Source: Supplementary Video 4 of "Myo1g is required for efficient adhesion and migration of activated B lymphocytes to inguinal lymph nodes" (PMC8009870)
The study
The authors compare B lymphocytes from wild-type mice and mice lacking Myo1g, a class I myosin that links actin filaments to the plasma membrane, and test its role in adhesion and migration, in lymph node vessels and in vitro.

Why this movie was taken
It is the confined-migration test. Spleen B cells activated with LPS + IL-4 are put in one chamber of a fibronectin-coated PDMS device and the chemokine CXCL13 in the opposite one. Channels 150 µm long and 5, 10 or 15 µm wide join the chambers; the 10 µm channels were the ones analysed. This file should show Myo1g-/- cells; a companion video shows wild type. The genotype is not printed in the frames, so it rests on file order. Single grey transmitted-light view, 10x objective, no fluorescent marker; a red arrowhead points to a cell. The printed clock runs from 0 to 160 s; the methods give 20 s intervals. No scale bar is visible.

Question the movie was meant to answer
How does a cell behave in a 10 µm channel under a CXCL13 gradient, including its speed and its contact with the walls?

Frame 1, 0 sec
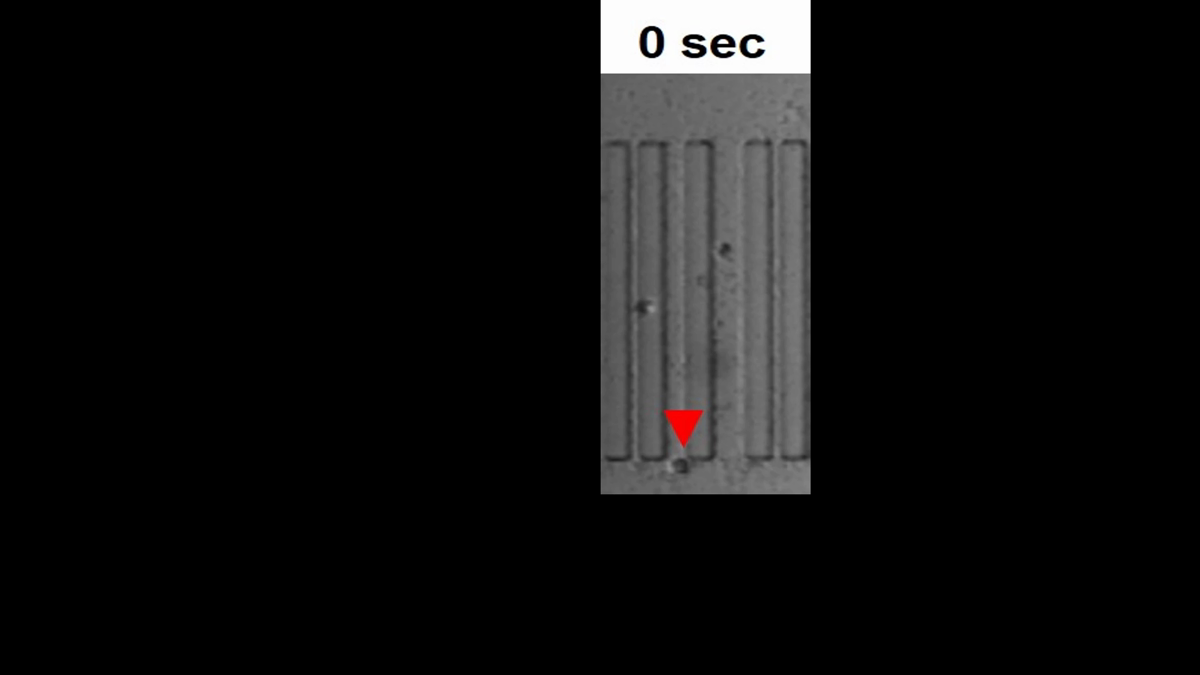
Activated mouse B cells are being asked to crawl through fibronectin-coated slots toward CXCL13, the chemokine that draws B cells into lymphoid follicles. The cells sense it through CXCR5, a G-protein-coupled receptor. In lymphocytes generally, this signalling polarises actin toward the front and myosin II contraction toward the rear, and activates integrins that can grip fibronectin. In a snug channel, a cell can also gain traction by pressing on the walls. Myo1g links cortical actin to the plasma membrane, so its loss could weaken membrane tension, protrusion or adhesion; the test is whether these cells, Myo1g-/- by file order, still advance quickly and keep wall contact.

At time zero the arrowed cell sits at the mouth of a channel, not yet confined. Taking the channel length as 150 µm, this channel is close to 10 µm wide and the cell roughly 8 µm across, so it should nearly fill the slot once inside. It is compact and rounded, with no lamellipodium or trailing uropod resolved at this magnification, so its polarity cannot be judged. Another cell already lies inside the neighbouring, wider channel. A small body beside the narrow channel on the other side overlaps the pillar, and its shading is reversed relative to the cells, so it may not be a cell inside that slot. The gradient itself is invisible; CXCL13 presumably lies beyond the far end, and directed movement remains to be shown.

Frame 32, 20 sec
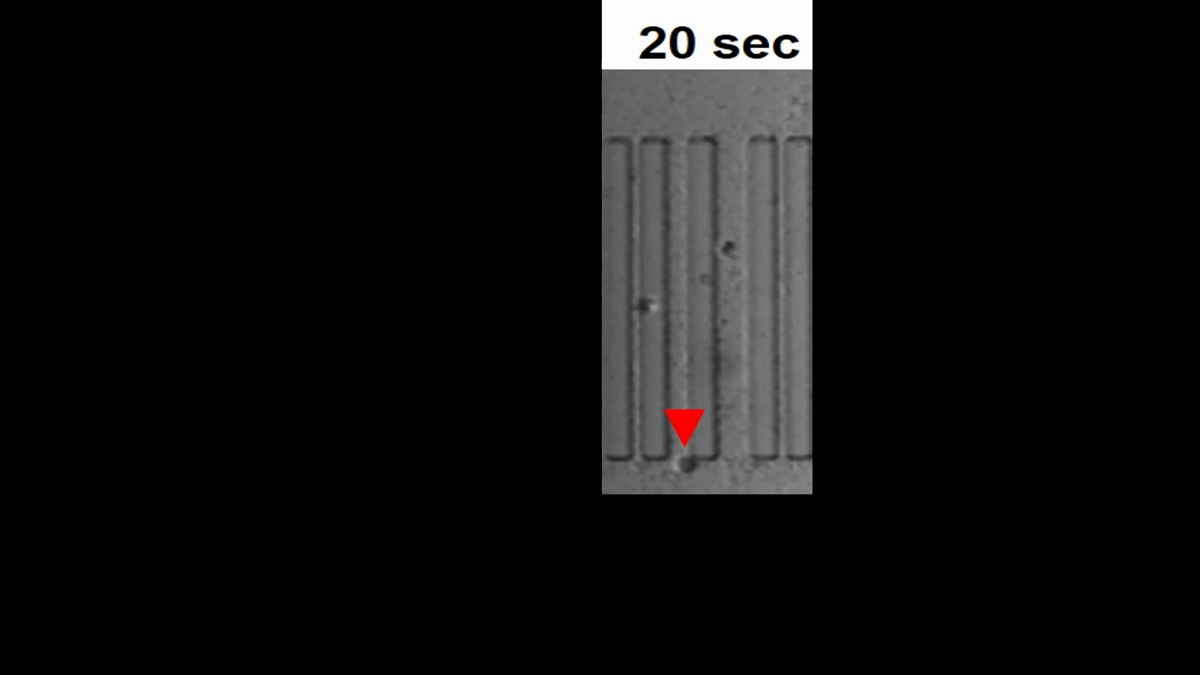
The arrowed B cell has not yet committed to the channel. After 20 s it is still at the mouth, having advanced less than 1 µm along the channel axis. Measured against the channel walls, it has at most edged a micron or two sideways toward one corner of the entrance, too little to separate crawling from passive jostling. It remains compact, with no protrusion resolved into the slot.

It may be probing the entrance and building integrin contacts on fibronectin before its cortex polarises, or simply resting there; transmitted light cannot tell these apart. The cell in the neighbouring wide channel also holds its place and its outline once the small image rescaling is allowed for. It may be stuck, and flow can differ between channels, so its stillness does not rule out fluid flow through the arrowed cell's slot.

Activated lymphocytes in other assays often crawl several microns per minute, so one 20 s pause is not evidence of a Myo1g-related defect. Speed and wall contact under confinement remain untested.

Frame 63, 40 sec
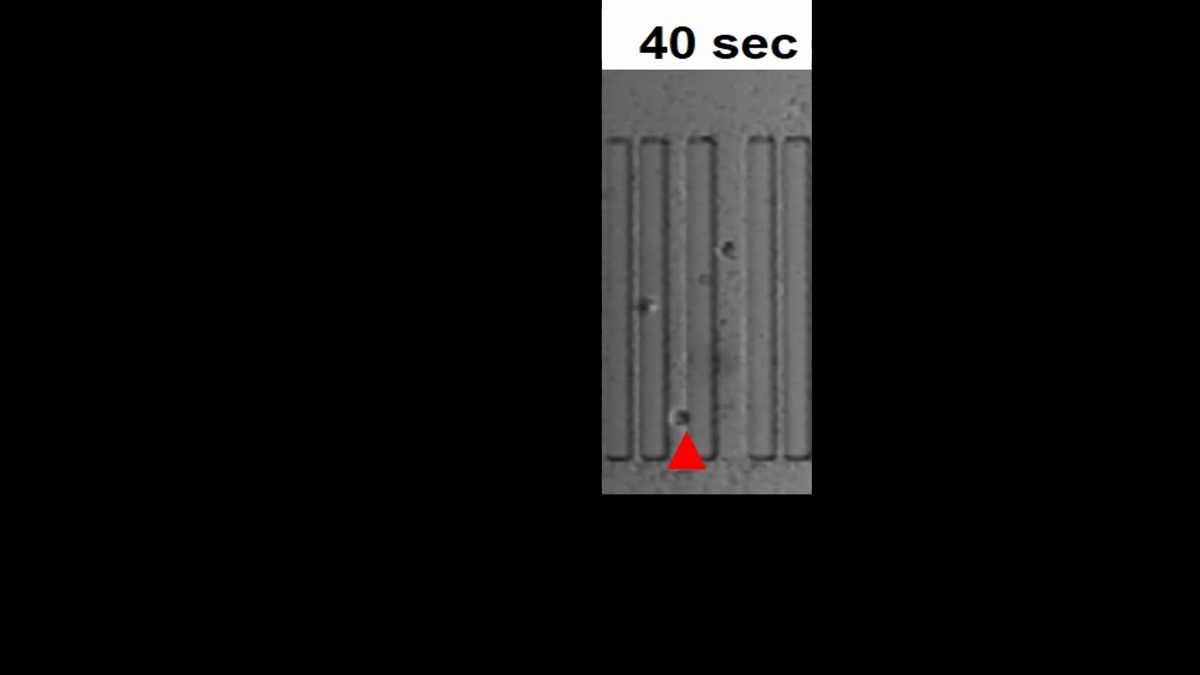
The arrowed B cell has now entered the channel, moving about 22 µm in 20 s from the mouth toward the presumed CXCL13 side, if the channel is 150 µm long. That averages about 1.1 µm/s, or 65 µm/min, several times the usual lymphocyte crawling speed in other assays; naive B cells in lymph node follicles average about 8 µm/min [PMC9627044].

The cell remains compact and nearly round, spanning the slot closely enough to touch or nearly touch both walls, with no leading protrusion or trailing uropod resolved. If it is crawling, rapid cortical actin flow coupled weakly to the walls could drive it without strong integrin grip, and the loss of Myo1g might alter that coupling. But a round cell moving this fast could equally be carried by fluid through this channel. Continued steady travel, pauses or polarisation would help separate these.

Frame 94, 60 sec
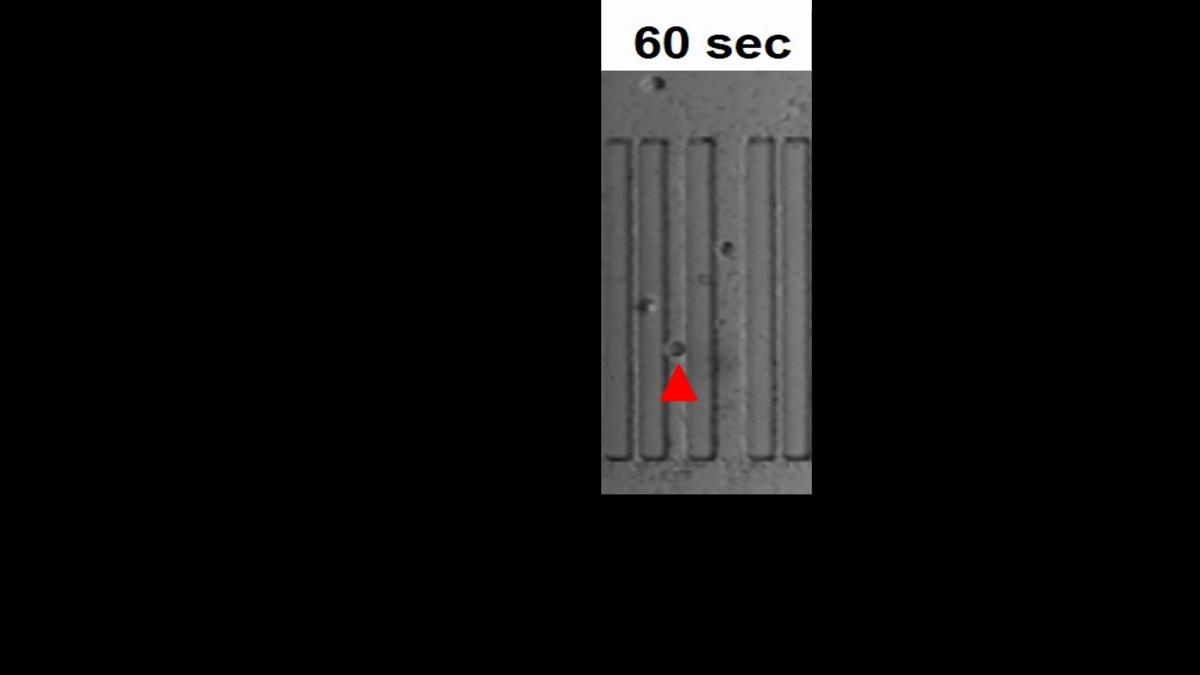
The arrowed B cell is now travelling fast inside the channel. It covers about 32 µm in 20 s, compared with about 22 µm in the previous interval, again toward the presumed CXCL13 side. That is about 1.6 µm/s, or nearly 100 µm/min, further above typical lymphocyte crawling speeds in other assays. The earlier interval may have included more waiting at the mouth, so the difference need not be acceleration.

The cell stays round, about 8 µm across, without the elongation, leading protrusion or uropod expected of a strongly polarised crawler. It has shifted about 2 µm from one wall toward the other while advancing, so any wall contact seems light or shifting rather than firmly anchored. Low-grip actin-driven sliding and passive transport by fluid both remain possible.

The cell in the adjacent wide channel holds its place and outline, so it is probably adherent or lodged. Another cell has appeared in the far chamber; its route is unseen, and it could have drifted in from outside the view.

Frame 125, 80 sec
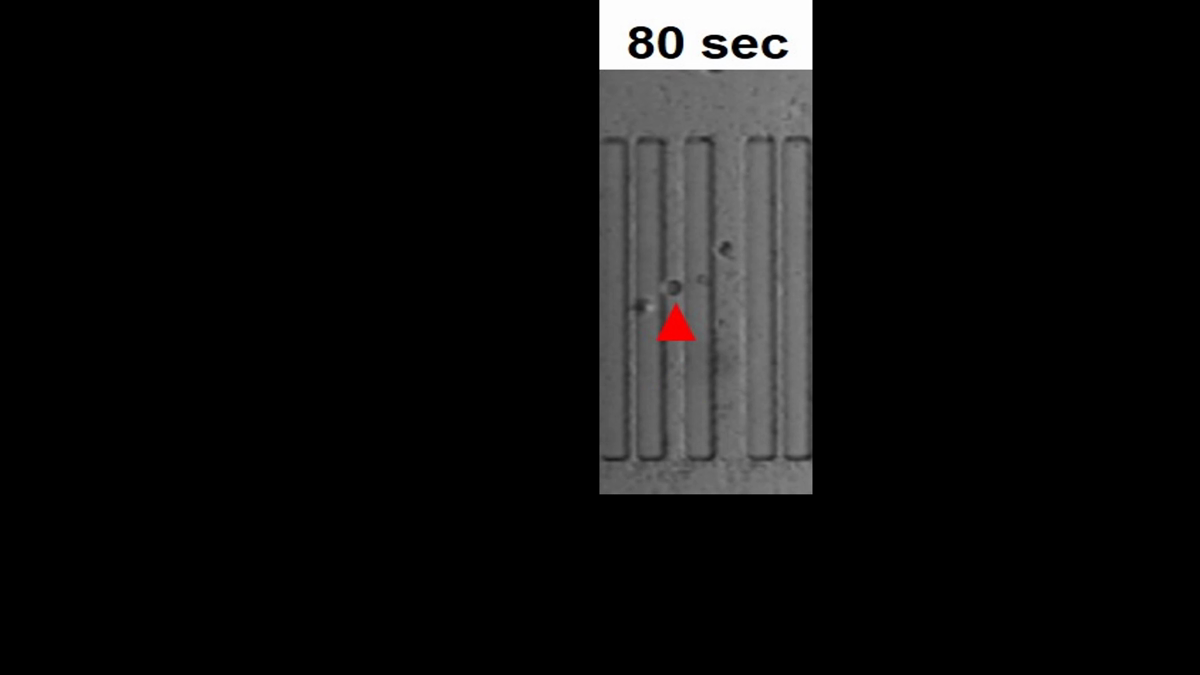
The arrowed B cell keeps a fast, nearly steady pace and has passed the channel's midpoint. It covers about 29 µm in 20 s (roughly 1.4 µm/s, 87 µm/min), close to the previous 32 µm, which fits a late start at the mouth followed by even travel rather than progressive acceleration.

The cell remains round and spans most of the slot, with its outline close to both walls and no resolved protrusion or uropod. Sustained speed without elongation argues against strong, cyclic integrin grip and release, but it fits both low-friction cortical sliding and passive carriage.

The cell in the adjacent wide channel still holds its place. The cell seen in the far chamber is no longer where it was, and a cell-like edge now shows farther out; if it is the same cell, it moved at least about 27 µm, mostly sideways, so drift there is possible. Without a flow marker, this speed cannot yet be assigned to motility or to Myo1g loss.

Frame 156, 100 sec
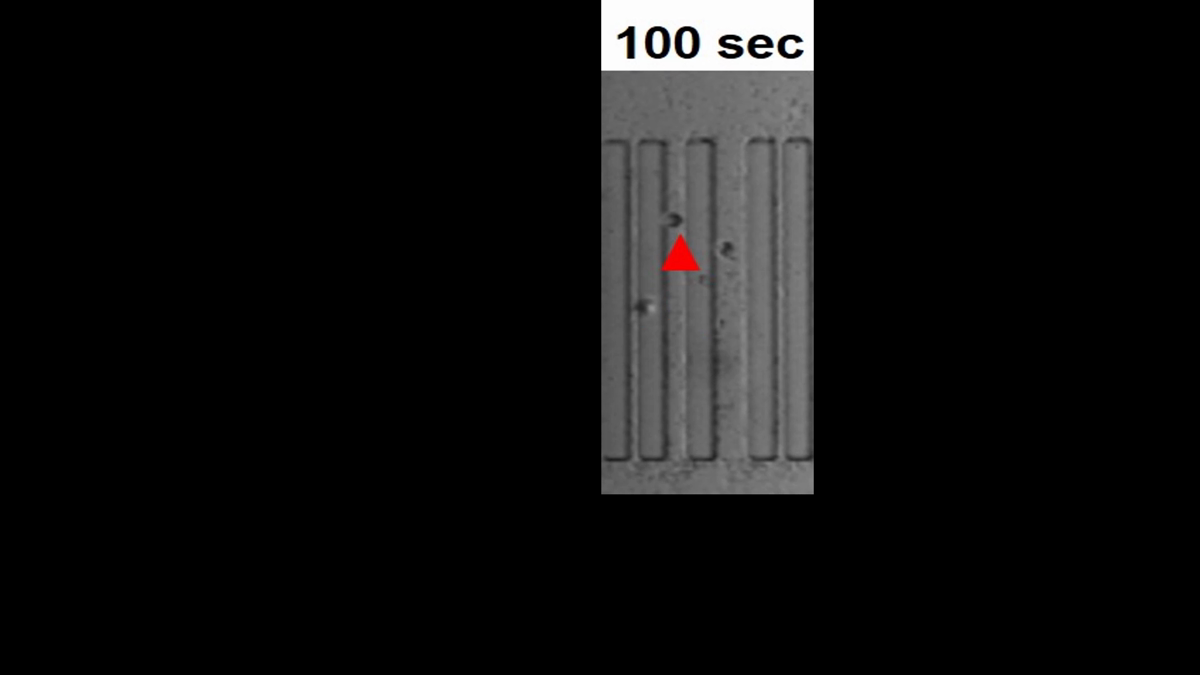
The arrowed B cell keeps its fast, even pace, advancing about 32 µm in 20 s (roughly 1.6 µm/s, 97 µm/min) to within about 37 µm of the far end. Its last three steps are about 32, 29 and 32 µm, with no pause or reversal at this sampling. This steadiness does not by itself separate carriage by fluid from crawling: amoeboid cells in other narrow channels can also move persistently at constant speed while touching opposing side walls [PMC4262208].

The cell still shows no elongation or uropod. Its outline now reads as a crescent that blends into one wall, suggesting closer contact there, although wall shading or a focus shift could look the same. If it is touching, the contact is not slowing it measurably.

The wide-channel cell stays put. A pressure difference should also drive fluid through that channel, so its cell would need to be adherent or wedged to resist it. The cell-like edge in the far chamber has left view, consistent with drift outward but not proof of flow.

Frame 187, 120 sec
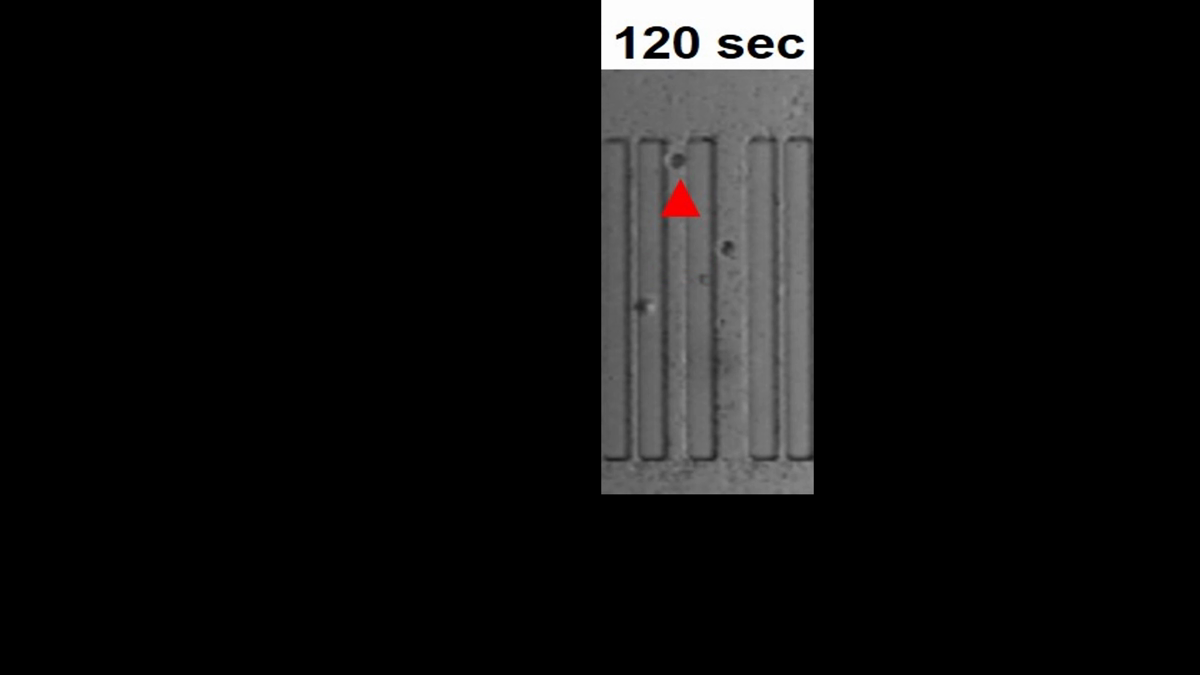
The arrowed B cell is still moving fast and has almost crossed the channel. It advances about 27 µm in 20 s (roughly 1.4 µm/s, 82 µm/min), leaving about 10 µm to the far mouth. Its last four steps, about 32, 29, 32 and 27 µm, show no clear slowing, reversal or cumulative speeding up toward the presumed CXCL13 source.

The cell reads as a full, round disc again, near the channel's midline with a halo over one wall. The crescent I linked to closer wall contact was therefore brief or, more likely, an effect of focus or shading. A firm integrin anchor would be expected to drag or stretch the cell, and neither is visible, so its grip on fibronectin is probably weak or very short-lived. Low-friction cortical sliding and passive carriage both remain possible.

The cell beside a wall of the wide channel stays where it was, so fast travel is not shared by all the cells here. What the arrowed cell does on leaving confinement may be informative.

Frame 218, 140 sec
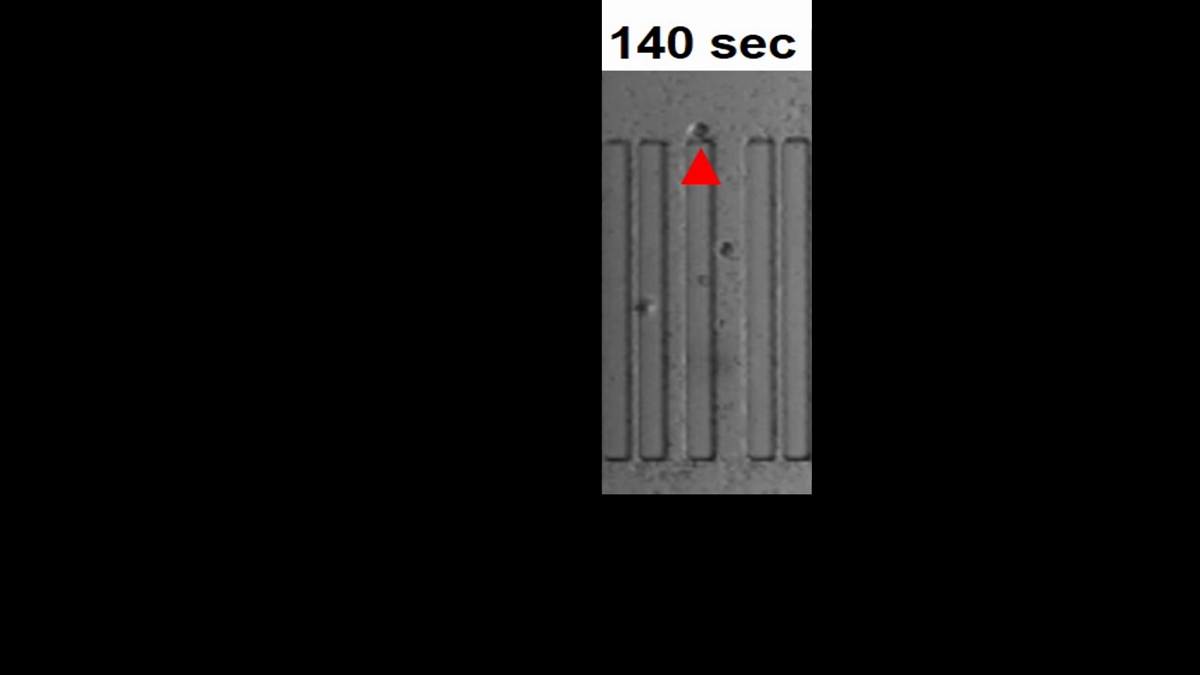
The arrowed B cell has left the channel and turned along the blunt end of the wall separating its channel from the wide one. It went from about 10 µm inside the mouth to about 5 µm beyond it, and about 11 µm sideways. Its net displacement is about 19 µm; going around the corner requires at least roughly 22 µm, so it averaged at least about 1.1 µm/s. That minimum is below the 1.4-1.6 µm/s inside, but a curved or interrupted path would be unseen, so real slowing is likely rather than proven.

The turn fits either explanation. Fluid leaving a slot slows and spreads, which could carry a cell sideways. A crawling cell losing two-sided confinement would lose traction and could follow the remaining surface, perhaps with weak fibronectin adhesion. Since it now lies beside the wall end, contact is possible but not proven. One flank looks brighter, but focus or shading could explain that, and no clear protrusion or uropod is resolved.

The turn is also not straight up the presumed CXCL13 axis, though the gradient probably flattens in the open chamber. The wide-channel cell remains in place.

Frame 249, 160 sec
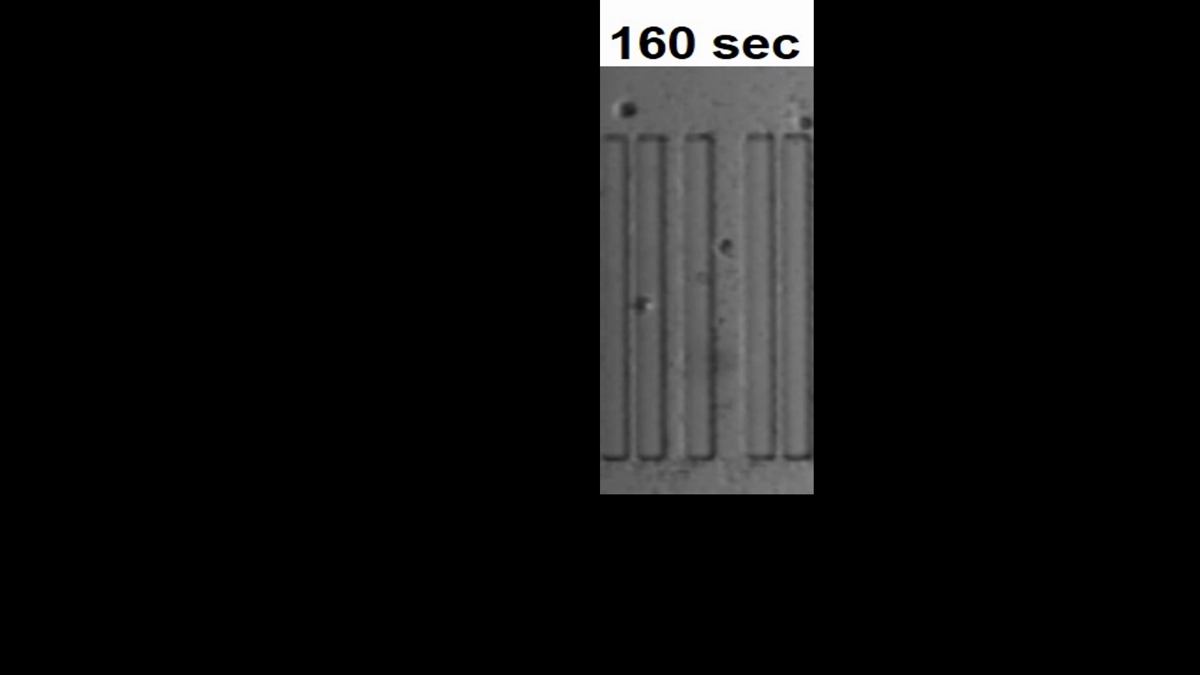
The arrowed B cell has left the end of the wall where it sat, so any grip there was short-lived. The frame has no arrowhead, and two cells now lie in the far chamber, so its identity is uncertain. One is about 35 µm away, back across the channel exit and farther into the chamber (about 1.7 µm/s if it is the arrowed cell). The other is about 50 µm away on the opposite side (about 2.5 µm/s). Size does not settle it: the nearer cell looks larger, near 9 µm against 8 µm, the other is cut off by the edge of the view, and the image is softer. At least one is a newcomer whose route was unseen, and the arrowed cell may have left the view.

The exit therefore gives no reliable speed and cannot show whether losing two-sided confinement cost the cell traction. The new arrival does show that cells can reach this part of the open chamber within 20 s, by crawling or by drift. The wide-channel cell stays put.

Inside the channel, the arrowed cell averaged about 1.4 µm/s over 100 s, staying rounded and close to the walls. One cell without a flow marker cannot tie this speed to CXCL13 or Myo1g loss.

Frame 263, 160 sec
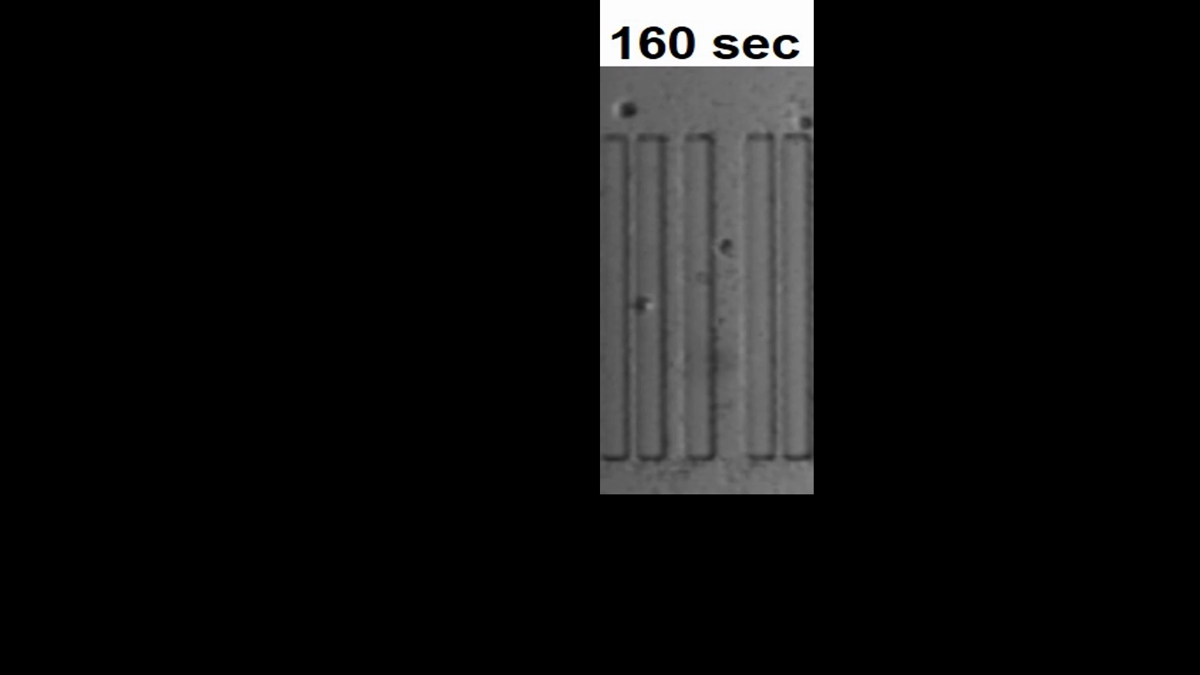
The B cells show no new behaviour here: the clock still reads 160 s, and every cell keeps the same position and outline. This is most likely the final image held on screen, so the two cells in the far chamber cannot be said to have stopped or adhered.

The open question therefore stays open. The arrowed cell crossed its channel rounded, fast and close to both walls, which fits either low-grip cortical sliding or passive carriage by fluid. Separating crawling from carriage would need tracer beads or a no-CXCL13 control, and linking the speed to Myo1g would need many cells compared with wild type.

